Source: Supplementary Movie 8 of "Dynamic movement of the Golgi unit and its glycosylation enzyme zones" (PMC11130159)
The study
The authors tag endogenous Golgi proteins by CRISPR/Cas9 knockin and use super-resolution microscopy to study the organisation of the Golgi and its glycosylation enzymes in cultured cells. They call the small Golgi pieces outlined by golgins 'Golgi units'.

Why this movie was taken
Other movies used cells overexpressing fluorescent giantin or golgin-84, which might itself alter the Golgi. Here a living human Caco2 cell carries a Halo tag on its own golgin-84 gene, so the protein is at endogenous level. Golgin-84 (white on black) marks the rim of Golgi units. No nocodazole is mentioned. Imaging is 3D time-lapse by SCLIM (a fast spinning-disk confocal), with stacks rendered as 3D views. One channel, one panel; the opening is a wide view with a title and grid (one grid unit 2.94 µm), the last frame a closer view without a grid. X, Y and Z axes are drawn. The printed clock runs from 0 to 20 min; playback is labelled 300x; the interval between volumes is not stated. Blue and magenta arrows and arrowheads were added by the authors.

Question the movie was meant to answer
How do Golgi units behave over time when golgin-84 is not overexpressed?

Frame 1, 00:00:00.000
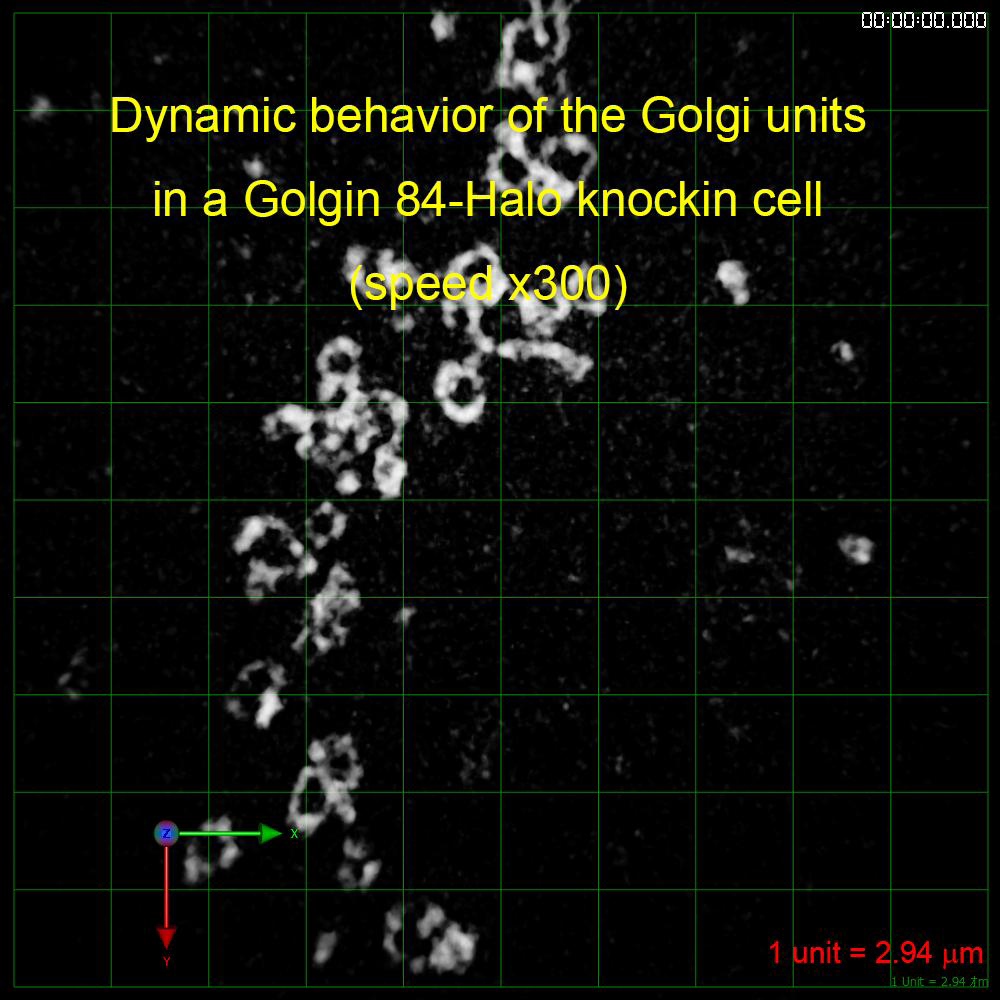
This Caco2 cell carries a Golgi built of many small, linked pieces, and golgin-84, tagged on its own gene, marks their rims. Golgin-84 is a coiled-coil protein anchored in the membrane near its C-terminus. In other work it binds Rab1, helps capture COPI vesicles and supports the Golgi ribbon; its preference for curved cisternal edges would place these tethers where vesicles bud and fuse.

Now the Golgi stretches across the field as an irregular chain more than 25 µm long, with some units touching and others separated by gaps. Several units are rings about 1.5 µm across with dark centres, as expected if golgin-84 is sparse on the flat cisternal face. The bar-like piece beside one ring is probably a unit seen edge-on, though an elongated link is possible. A few smaller pieces lie several micrometres from the chain, and whether they are mini-units, detached fragments or parts of a neighbouring cell's Golgi cannot be told yet.

With no nocodazole mentioned and golgin-84 at endogenous level, the rings are unlikely to be products of overexpression. The movie now tests whether units keep their identity or join, separate and exchange membrane; one time point cannot distinguish touching from membrane continuity.

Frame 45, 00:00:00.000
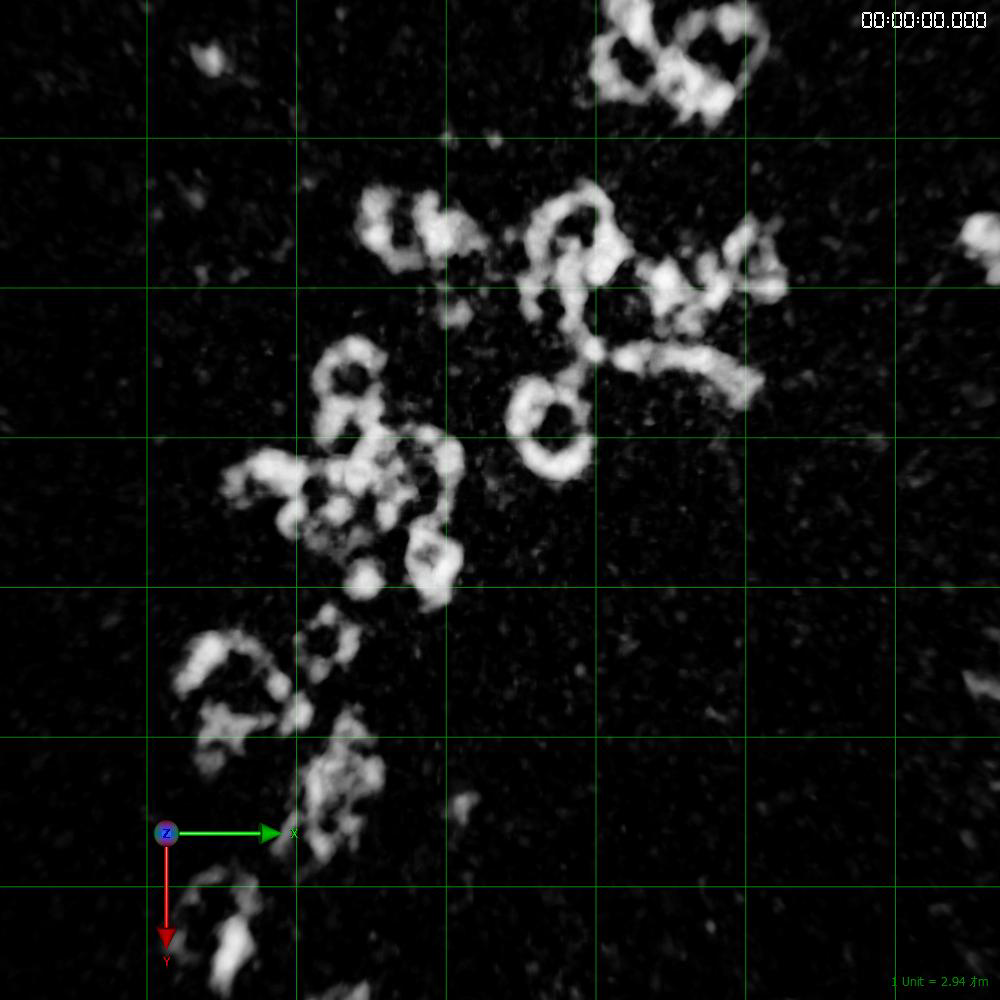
The Golgi keeps its overall chain while remodelling its units within minutes. The clock has returned to zero because the movie now replays the start in close-up, so the original pattern's return is not biological recovery.

In the first pass, the ring below the bar-like piece stood apart from 1 to 6 min. From 7 min, as the chain above shifted toward it, it was in contact with neighbouring units again. In the cluster beside it, the topmost ring was drawn out, and by 12 min it had left and met an isolated unit. This suggests detachment followed by reattachment, probably through microtubule-based movement plus tethering and membrane fusion, although tilting or overlap could mimic some changes. The golgin-84 signal also fell steadily, by about a quarter over 20 min, probably through bleaching, so thin late links may be missed.

Back at time zero, a narrow golgin-84-positive neck connects the ring to the unit above, while a small gap separates it from the bar. The shared marker still cannot prove that lumens are continuous. Because golgin-84 is at endogenous level, overexpression is not needed for this remodelling.

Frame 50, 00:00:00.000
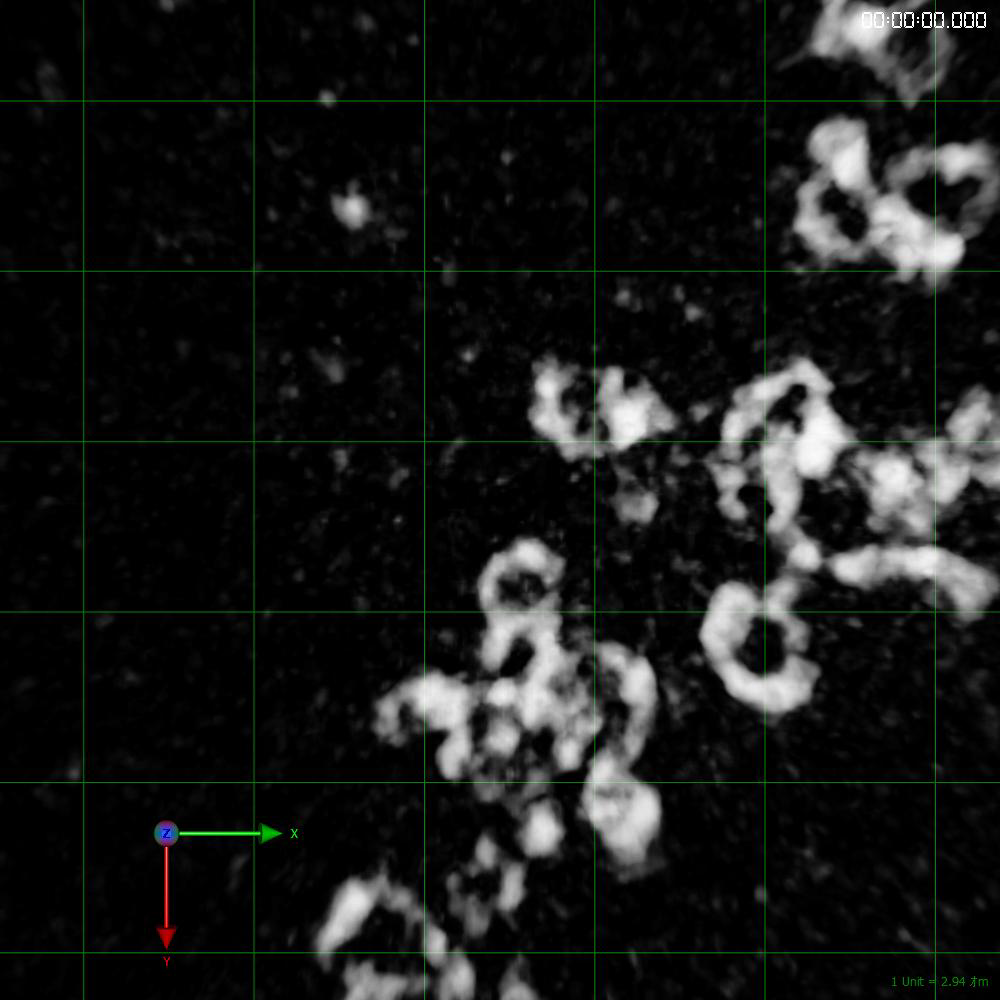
The Golgi has not visibly changed, because biological time is still at zero while the view shifts and enlarges. Small differences in unit outline therefore probably come from a slightly altered line of sight through the volume, not from membrane remodelling.

That shift still tells us something about 3D structure. The ring below the bar now looks more like a C, with a weak, notched side, and the unit at the foot of the neighbouring cluster has lost most of its dark centre. Golgin-84 rims are probably uneven and tilted differently from unit to unit. Some of the ring-to-arc changes in the first pass could therefore reflect units tilting rather than rims breaking, so that evidence for remodelling is weaker than I suggested.

The beaded neck from the ring to the unit above persists, as does the narrow gap to the bar. This modestly favours a real link over chance overlap, but tethering and membrane continuity remain indistinguishable.

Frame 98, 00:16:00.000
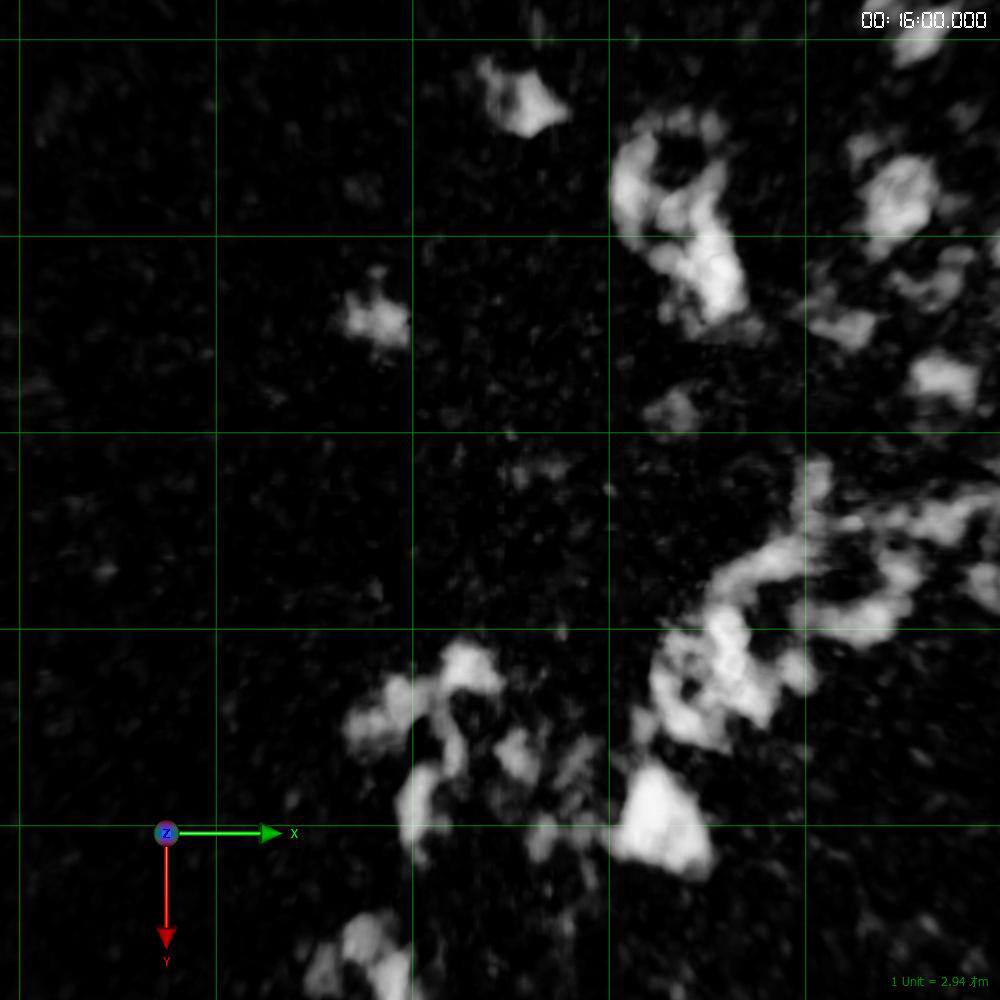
A Golgi unit is passed from one cluster to another, so the units behave as exchangeable modules. The exchange starts with a reach that does not last: at 4 min the ring at the top of the lower cluster gives way to a stalk, from which a dim, beaded golgin-84-positive strand runs almost or fully to the isolated unit above. By 5 min the strand is gone and the ring is back on a short stalk. By 9 min it is drawn out again; its link to the donor is dimmest at 10 min and brighter at 11 min, which the authors mark as detachment. Within another minute the unit moves roughly 2 µm and meets the isolated unit, leaving a small fragment behind. By 15 min the two form one ring nearly 3 µm wide, marked as fusion. Motors on microtubules probably pull the unit, then golgins tether it and SNAREs fuse the membranes, though this marker cannot show lumen mixing. At 16 min the product has a smaller ring and a bright bar, so it is tilting, folding or partly separating again.

The ring below the bar loses its neck by 1 min and rejoins neighbours at 7 min. This restores the case for real remodelling that I had weakened: tilting alone cannot move a unit between clusters.

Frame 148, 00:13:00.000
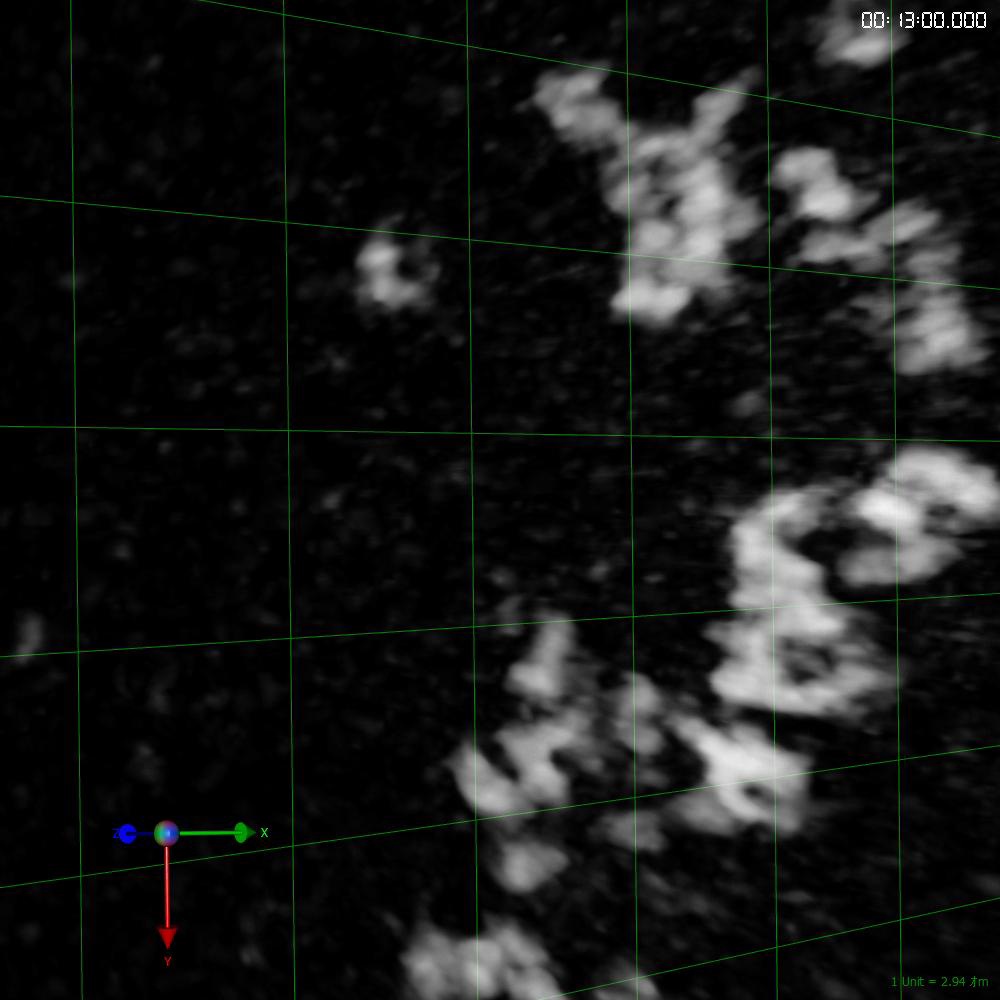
The Golgi does not hold the fusion product in one shape: by 17-18 min it is a cup with a bright foot, and by 20 min the foot joins a small loop beside it. The clock then restarts and the same volume is seen obliquely, so what follows is a second view, not a second transfer. At 4 min a few dim beads again lie between the donor's stalk and the isolated unit, and at 6 min the unit sits at the tip of a beaded golgin-84-positive stalk. By 12 min it has met the isolated unit, leaving a small fragment in the gap and a stump on the donor.

An early reach that withdrew, followed by a rapid crossing after the link to the donor had thinned, suggests that release from the donor or capture by the acceptor, not transport, limits the exchange, although one volume per minute leaves the timing loose. In other cells, dynein-driven tubules extend from donor stacks and fuse with acceptor stacks (PMC9263219), a plausible route here.

Contact seen from two directions argues against chance overlap, although blur along depth still hides narrow gaps. By 13 min the partners form a compact, patchy mass rather than one clean ring, so tethering and rim rearrangement probably precede the fusion marked at 15 min. The ring below the bar also rejoins its neighbours in this view, supporting true reattachment.

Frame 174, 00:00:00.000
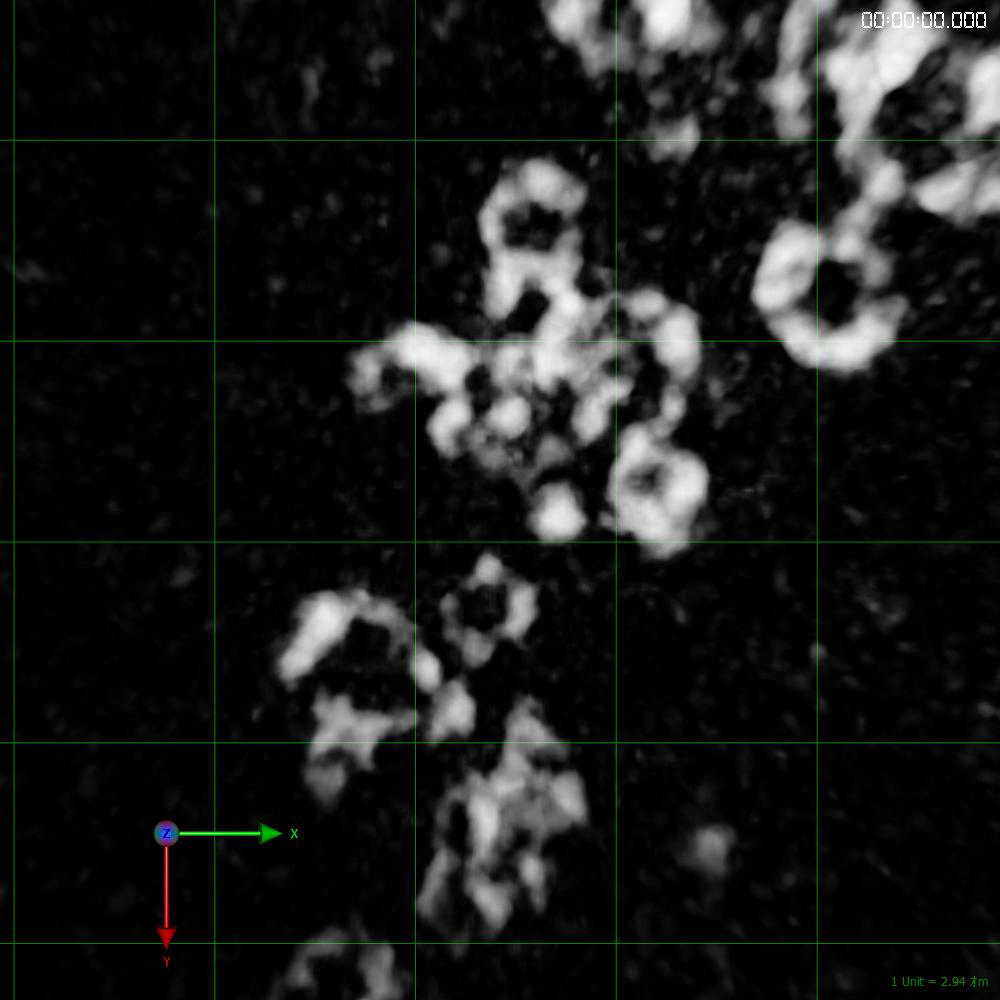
The Golgi goes on remodelling the transferred material after contact, so the fused unit does not settle into a stable ring. In the oblique view, the compact mass at 13 min rounds up into a ring-like body by 15 min, the time marked as fusion from the other side. By 17 min it has opened into a hook with a bright foot, close to neighbouring units, while a faint fragment stays in the gap to the donor. By 20 min the foot has broadened and encloses a small loop, with the hook's arm broken into separate pieces above it. This fits rim opening and partial re-separation better than folding alone, although a thin, dim link could be missed.

The clock then returns to zero for a different event, which the authors introduce as deformation and fusion. It is centred on the cluster that donated the unit, which starts as rings about 1.5 µm wide, smaller loops and beads joined by golgin-84-positive strands, with a rounded mini-unit beside the foot ring. Close packing probably places tethers within reach of several partners, but no fusion is visible yet.

The foot ring regains its dark centre at this angle, supporting tilt as the cause of its earlier filled look.

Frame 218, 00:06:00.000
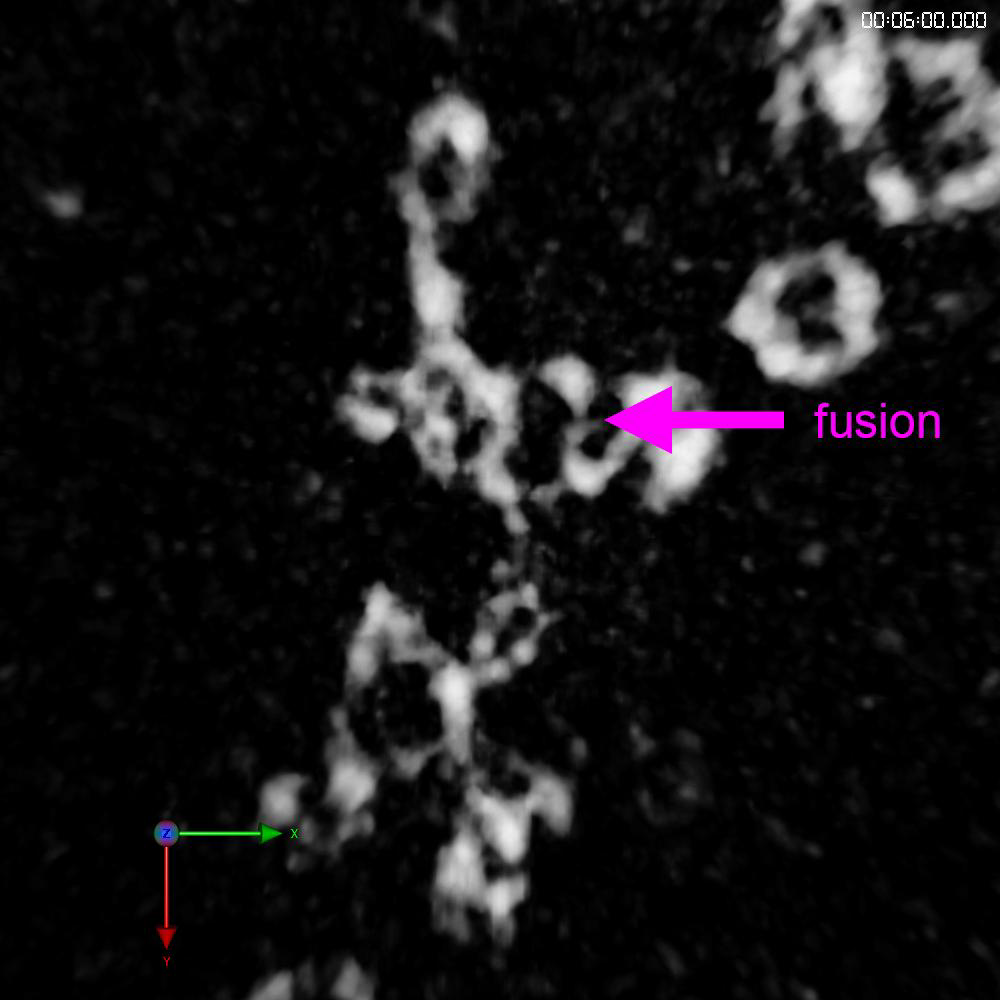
The donor cluster reorganises its units faster than I can track each one: it extends its top ring on a stalk while other units open, reach out, break away and meet again. By 3 min the compact mesh, the arc and the foot ring have given way to a winding golgin-84-positive strand running sideways from the core, probably opened and merged rims. By 4 min this strand has broken into separate pieces, with a compact double-looped unit at its far end and a looped body nearer the core; at the same time the top ring is pulled into the thin stalk that reaches toward the isolated unit. By 5 min both reaches are reversed: the top ring is back and the pieces form a branched strand, whose meeting with the core the authors mark as fusion. At 6 min the strand has gathered into small loops and a bright mass, with a second fusion marked between them. Gaps beside both arrows mean the new rims are incomplete, so contact is clearer than membrane merger.

At 6 min the top ring's stalk reaches about 2 µm, probably as motors pull against a membrane tether. Meanwhile the lower units become bridged, so one cluster can lose and gain links simultaneously.

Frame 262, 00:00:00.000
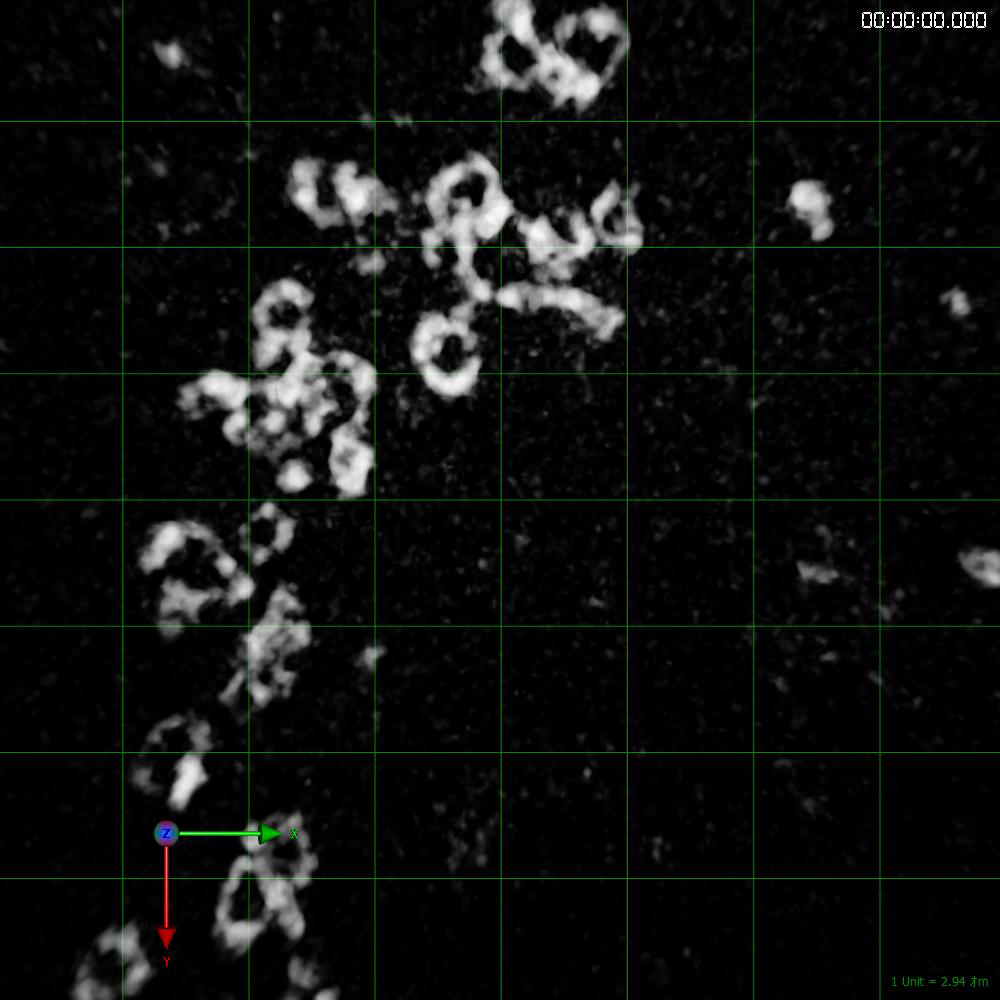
The donor cluster keeps joining, opening and compacting its units, so the contact marked as fusion does not yield a stable ring. At 7 min a gap remains at that contact, while the outer mass instead lies against the ring below the bar. By 10 min this mass has left that ring and sends two arms toward the cluster core, outlining an incomplete loop about 3 µm across. At 11 min the arms have parted from it: the core side closes into a nearly complete ring about 1.7 µm wide, while the mass stands alone and compact. By 12 min that ring is lost and the mass comes up against the ring below the bar again. By 17 min it is still compact beside that ring's chain, while the core has become dim beads, probably partly through bleaching. Rims may therefore open and reseal as partners change, though tilt could explain some compaction.

The top ring is pulled closer at 7 min, extends again by 10 min and has left the cluster by 12 min, leaving a tapering stump; opposing motor pull and membrane tension could explain the back-and-forth. Lower units show rings again at 17 min, suggesting that ring form is regained.

The clock has now restarted in wide view, so the original order is a replay.

